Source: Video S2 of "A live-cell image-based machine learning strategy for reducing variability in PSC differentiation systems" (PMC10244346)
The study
The authors differentiate human pluripotent stem cells into cardiomyocytes in multi-well plates, record the cultures by label-free bright-field imaging, and test whether image analysis can read the state of the cells.

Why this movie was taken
It follows one field of a differentiating culture from day 4 (label D4) to day 12 (D12). In the protocol, the Wnt activator CHIR99021 is given at the start, the Wnt inhibitor IWR1 is added for 48 h in the day 4-6 stage (cardiac progenitor stage), and medium with insulin is used from about day 7 (cardiomyocyte stage). The cell line and CHIR dose of this movie are not stated. Live frames are unlabelled bright field (grey). The last view is a fluorescence image after fixing and staining: cTnT, a cardiomyocyte marker, in green; Hoechst, nuclei, in blue. Straight dark lines there are probably seams between stitched tiles. Single panel; the frame interval is not stated. Scale bar 200 µm.

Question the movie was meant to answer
How do the appearance and arrangement of the cells change over these days, and how does this relate to where cTnT is found at the end?

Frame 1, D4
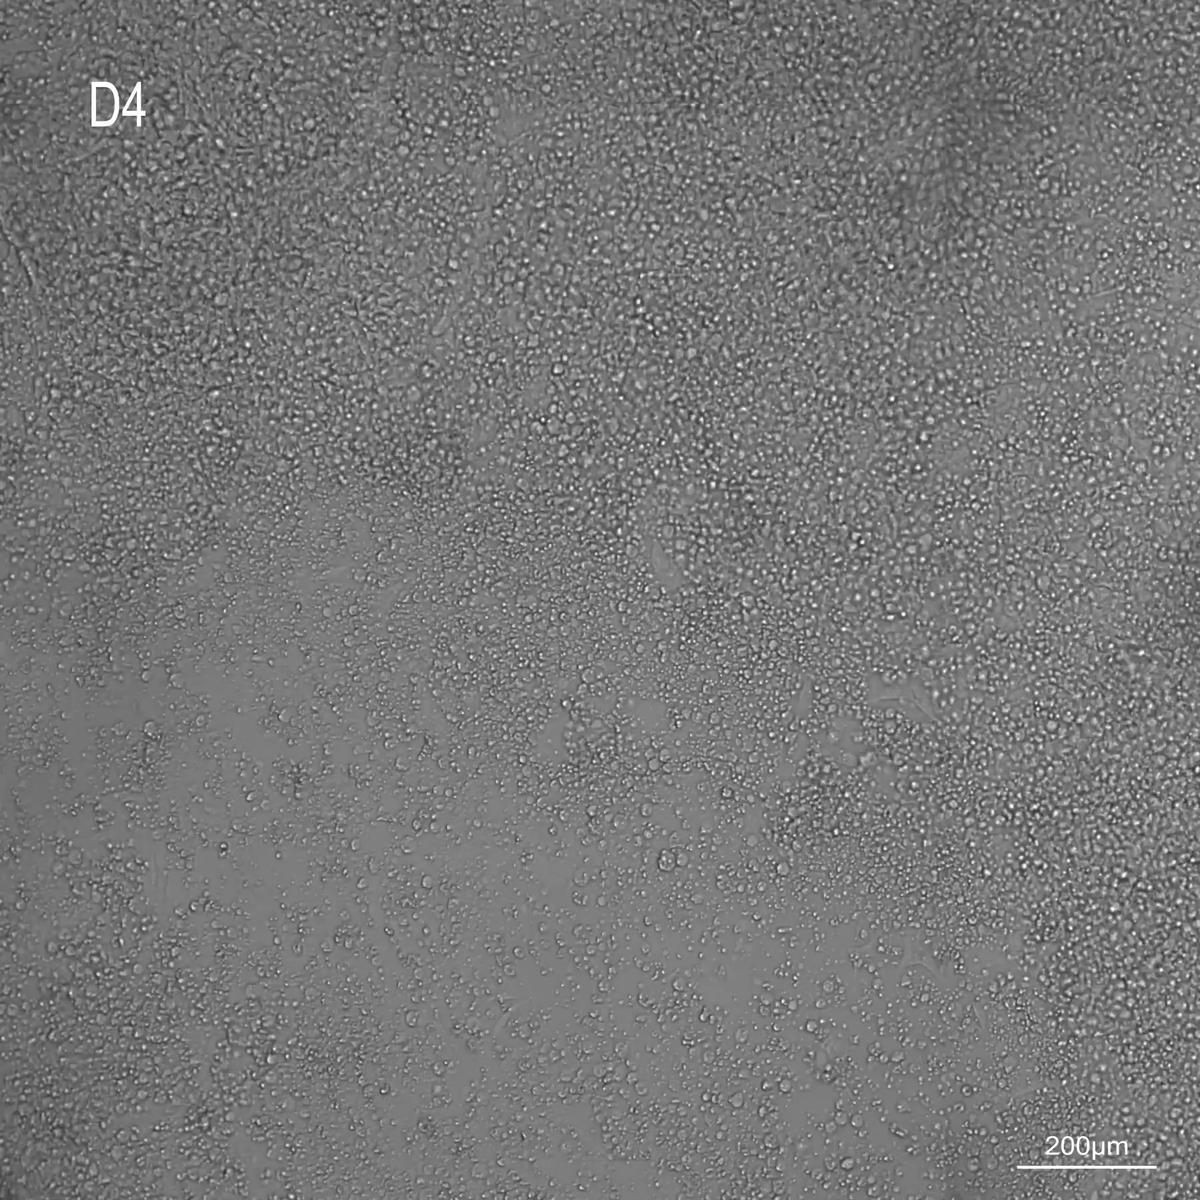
The culture is a sheet of human pluripotent stem cell derivatives being steered toward heart muscle by switching Wnt signalling on and then off. In this protocol CHIR99021 blocks GSK3, so β-catenin accumulates and pushes cells into mesoderm; IWR1 then stabilises Axin and lowers Wnt signalling, which in other work lets cardiac mesoderm become cardiac progenitors and later cTnT-expressing, contractile cardiomyocytes. Cells respond unevenly, depending on local density and CHIR exposure, so the movie asks whether the early look and arrangement of cells foretell where cTnT appears.

At day 4, around the start of IWR1 treatment, the population is already uneven. Cells are crowded across the upper and right parts of the field, where short, elongated cells lie packed among many rounded, refractile bodies. Toward the lower left, scattered round bodies of mixed size sit over smooth ground, which could be bare substrate or very flat cells that give little bright-field contrast. Many of the round bodies are probably dying or detached cells, since in other hPSC cultures CHIR causes dose-dependent death that varies with density and cell-cycle state [PMC5989659], though some could be dividing cells. No muscle-like bundles are recognisable, a single view cannot show beating, and unlabelled cells cannot yet be assigned a fate.

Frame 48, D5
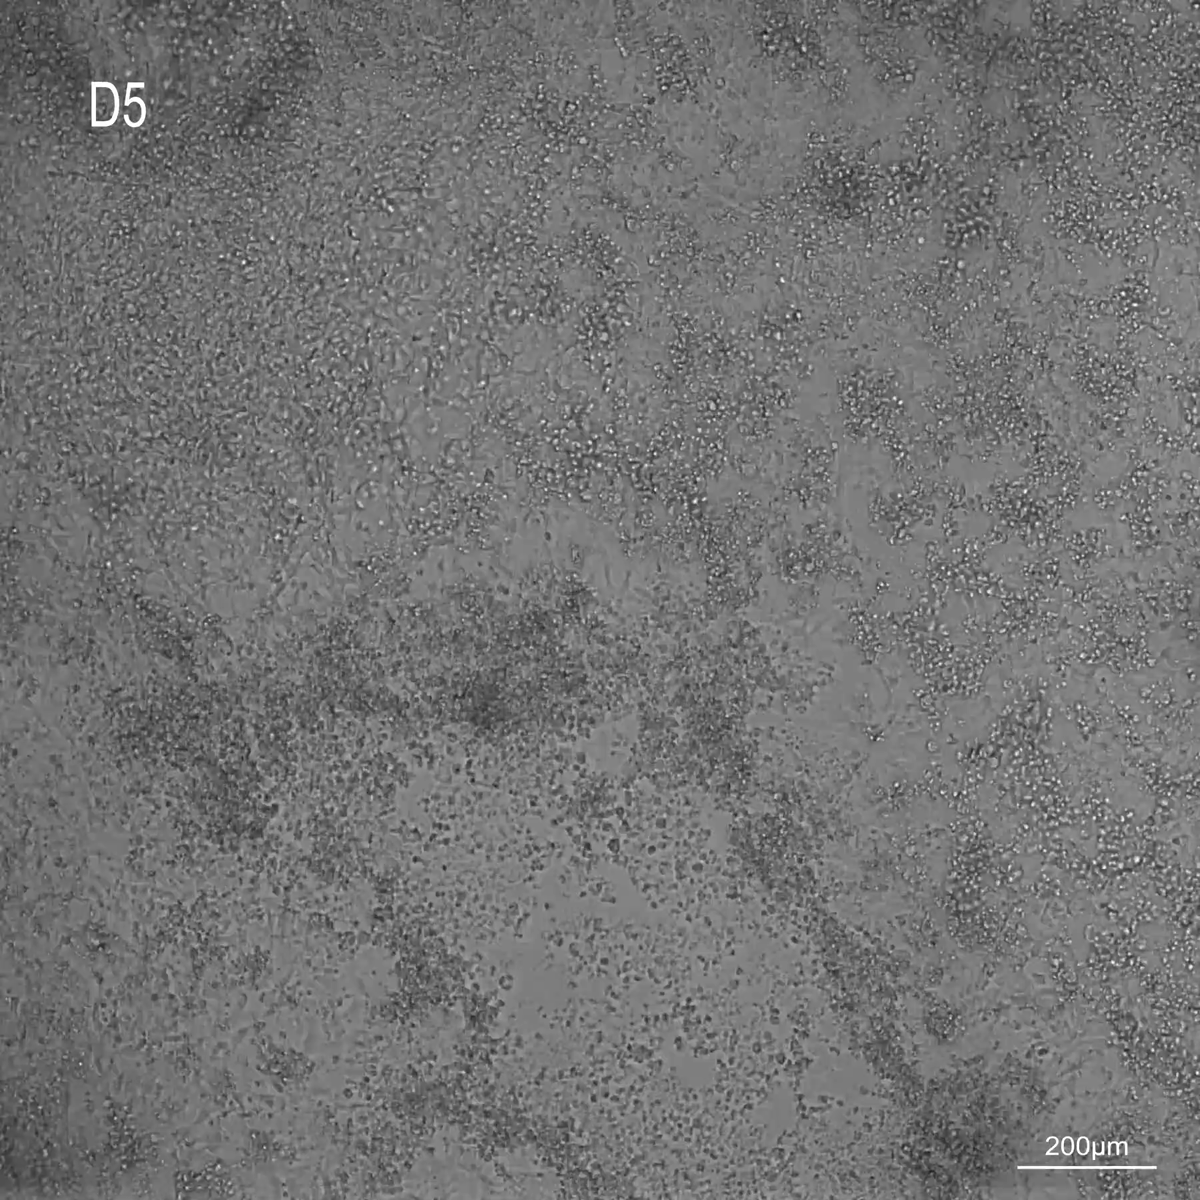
The loose round bodies gather into clumps during this day, while the attached cells beneath them become easier to see as a flatter layer. On the right, the near-continuous carpet of refractile bodies has broken into islands, and the gaps between them show faint outlines of spread, elongated cells. This suggests that some of the smooth ground at day 4 was thin cells rather than bare substrate.

Around the sparse region, bands of crowded bodies build up gradually. They then look suddenly darker and sharper at the end, and much of that last step is probably refocusing, perhaps after plate handling, rather than abrupt death. The clumps are probably mainly dead or dying cells sticking together and drifting in the medium, though living cells pulling together through adhesion could contribute. The upper left keeps a dense layer of short, elongated cells, possibly progenitors during IWR1 treatment, but nothing here identifies their fate.

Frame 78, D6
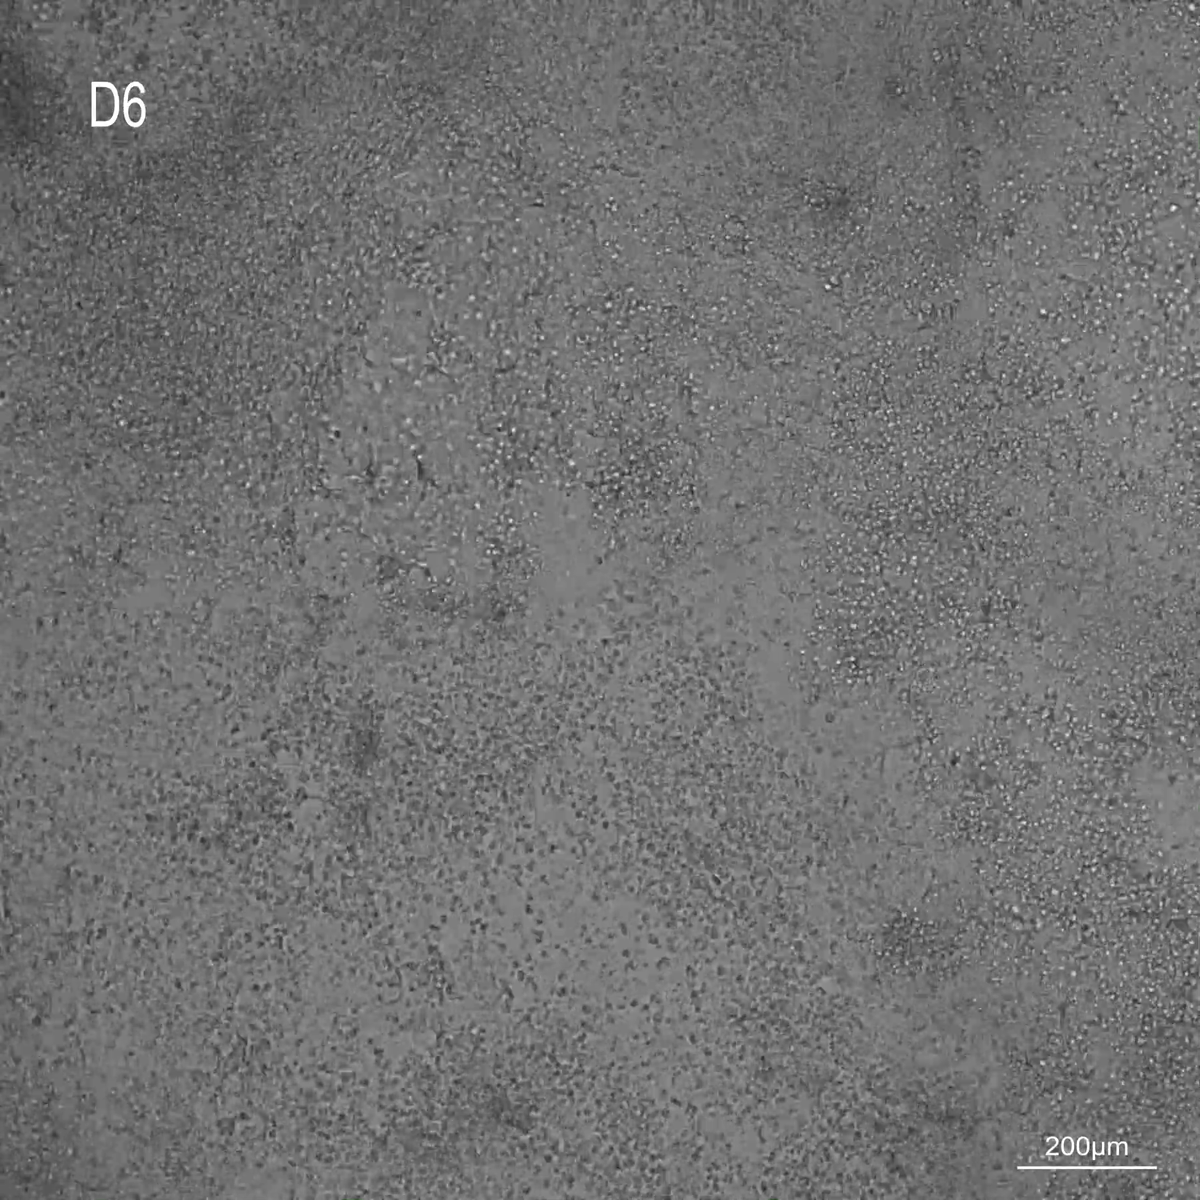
Through the rest of day 5 the clumps keep their places and change slowly: the bands around the sparse region loosen and shift a little, and the refractile islands on the right become less distinct. Then, at the switch to day 6, the whole pattern is lost in one step, and the bodies that formed the bands lie scattered fairly evenly. The attached cells jump sideways together by about 55 µm at the same step, so the plate was probably moved and replaced. A medium change, perhaps the one ending the 48 h IWR1 treatment, most likely stirred the loose bodies up and let them resettle. This strengthens the view that the clumps were mainly loose, dead or dying cells, and weakens the idea that adhesion between living cells held them together.

The attached cells in the upper left and centre keep their arrangement through the step, apart from that shared shift. Dark-edged outlines appear among them late in day 5, possibly local cell rearrangement or retraction. Any cardiac progenitors are probably in this attached layer, but debris still hides much of it and no muscle-like bundles are recognisable. Beating could not be seen in any case, because successive views lie more than an hour apart.

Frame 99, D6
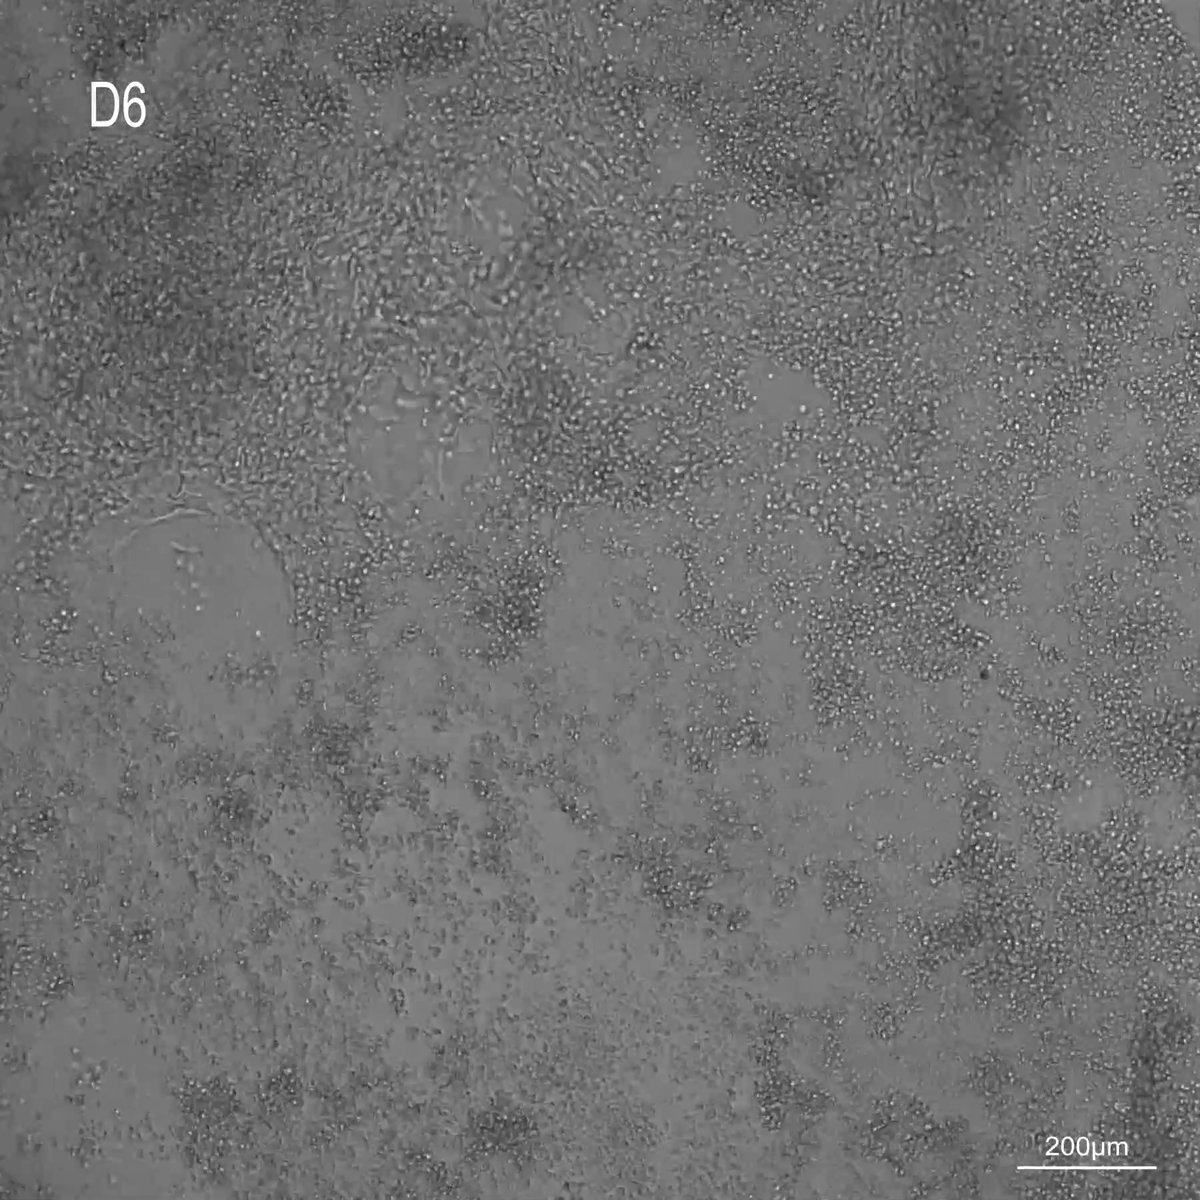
The attached layer is reorganising during day 6. A smooth, rounded area clears at the left margin, and by the end an arched border surrounds its upper and right sides, with thin, elongated cells lying along the upper rim. Tension in the sheet has probably pulled cells back from a gap, with those at the rim stretched along it, but a patch of very flat cells or a fluid-filled blister could look similar. In the upper left and centre, elongated cells stand out as a coarse, interwoven layer around other smooth patches. Cardiac progenitors may be there, though shape alone cannot show it.

Over the lower left, the scattered bodies gather again into islands over this period, as expected of loose, sticky dead cells after stirring. A few clumps build around spots already dense at the start, so some may be anchored to attached cells. Their switch from dark to bright is mainly focus, not a change in viability. No muscle-like bundles are recognisable yet.

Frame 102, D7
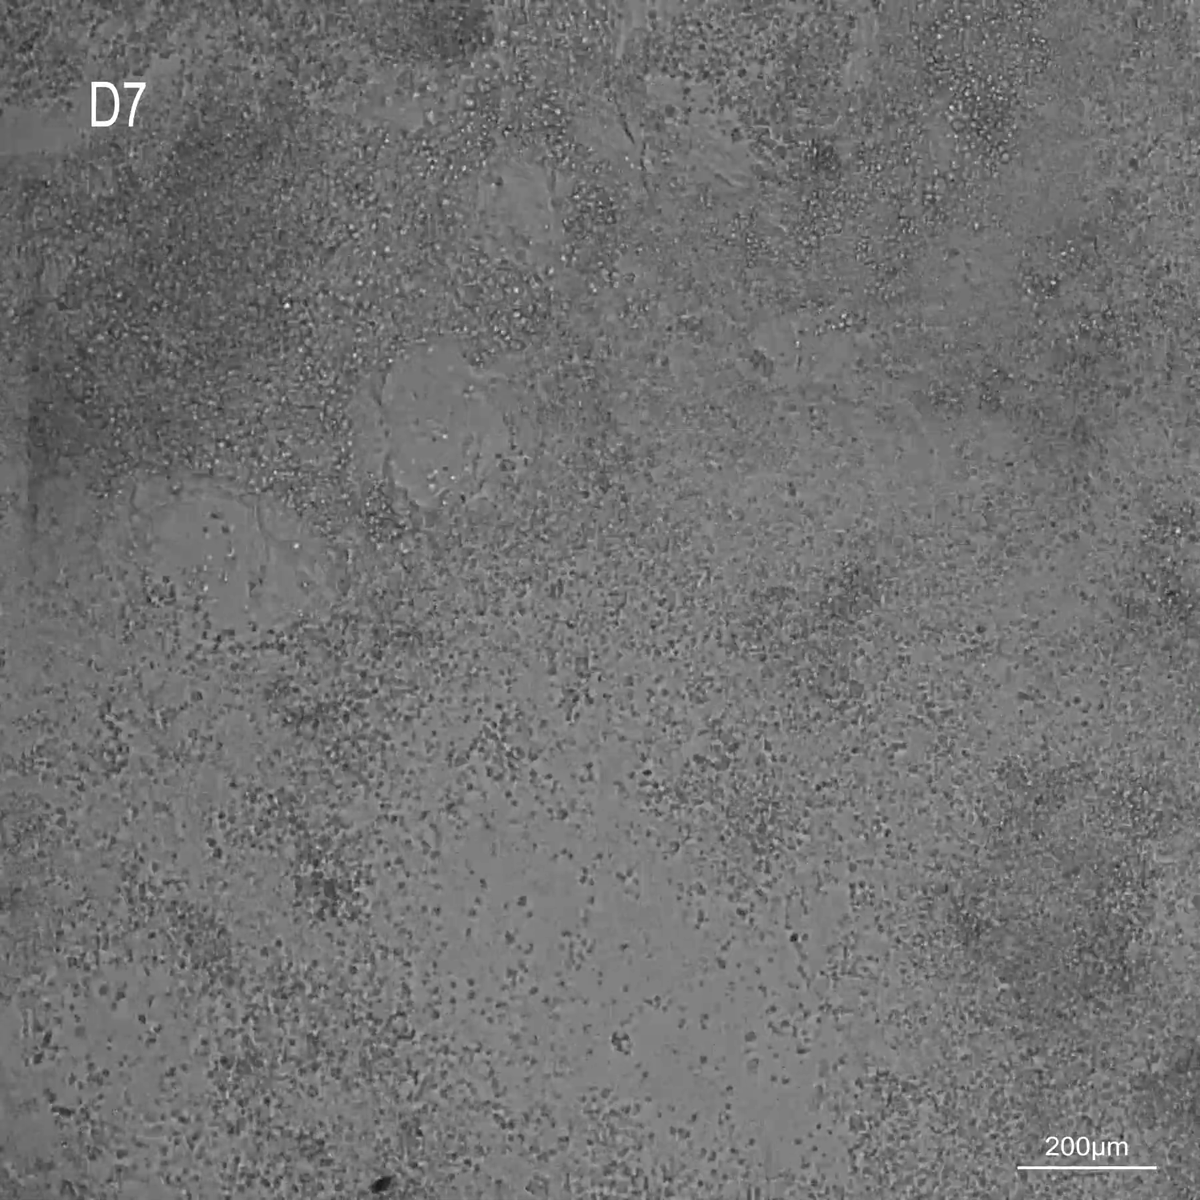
The culture's loose bodies lose their pattern of clumps in one step at the switch to day 7. Bodies that had formed islands now lie scattered as separate dots, most obviously over the lower left. The attached layer shifts as a unit by about 65 µm at the same step, so the plate was probably moved, here perhaps for the change to insulin medium. Stirring then explains the scattering better than crawling. Day 6 holds only about half as many views as a full later day, however, so hours may be missing and slower changes could be folded into this step. Insulin can support survival and growth through PI3K-Akt, but no such response can be read from this step.

The attached layer keeps its arrangement. The rounded patches at the left margin and nearer the centre stay about the same size, so they are features of the sheet, not gaps in debris. Loose bodies now hide the lower edge of the first, while the second has a cleaner rim and loses the bright, elongated cells that crossed it. Fine streaks now visible at the upper centre are probably elongated cells uncovered as debris moved away. The upper-left layer looks finer-grained, which may be mostly focus. No muscle-like bundles are recognisable.

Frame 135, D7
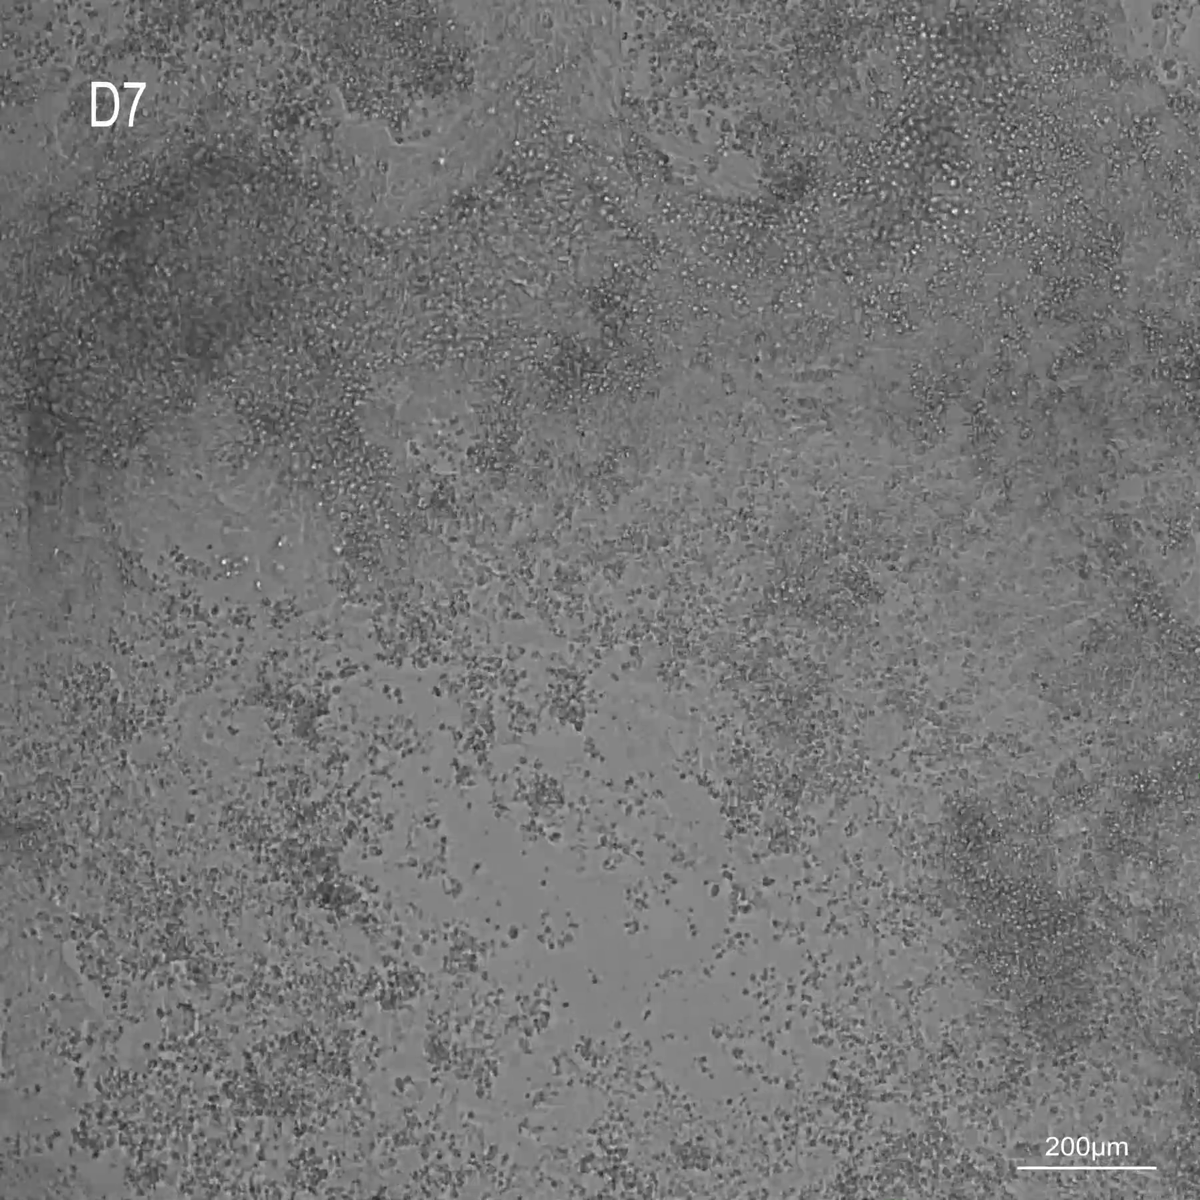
The attached sheet is remodelling during day 7, closing some of its smooth patches and opening another. The patch nearer the centre first stays sharply outlined, then narrows steadily until granular, cell-like texture covers most of it. A smaller patch above it disappears, and the upper part of the left-margin patch fills with faint streaks. A new smooth area meanwhile widens near the upper left. Cells are probably crawling and spreading into gaps while tension pulls the sheet thin elsewhere, though blisters that drain and refill could look similar, and debris settling may hide some borders.

Small, closely packed cells, bright-centred at this focus, now form a continuous band from the upper left between the old patches. Toward the lower right, a broad dense area becomes narrower and darker, suggesting compaction. These could be progenitors gathering into thicker tissue, but no marker shows this yet. Over the sparse region, loose bodies gradually clump again, as after the earlier stirring.

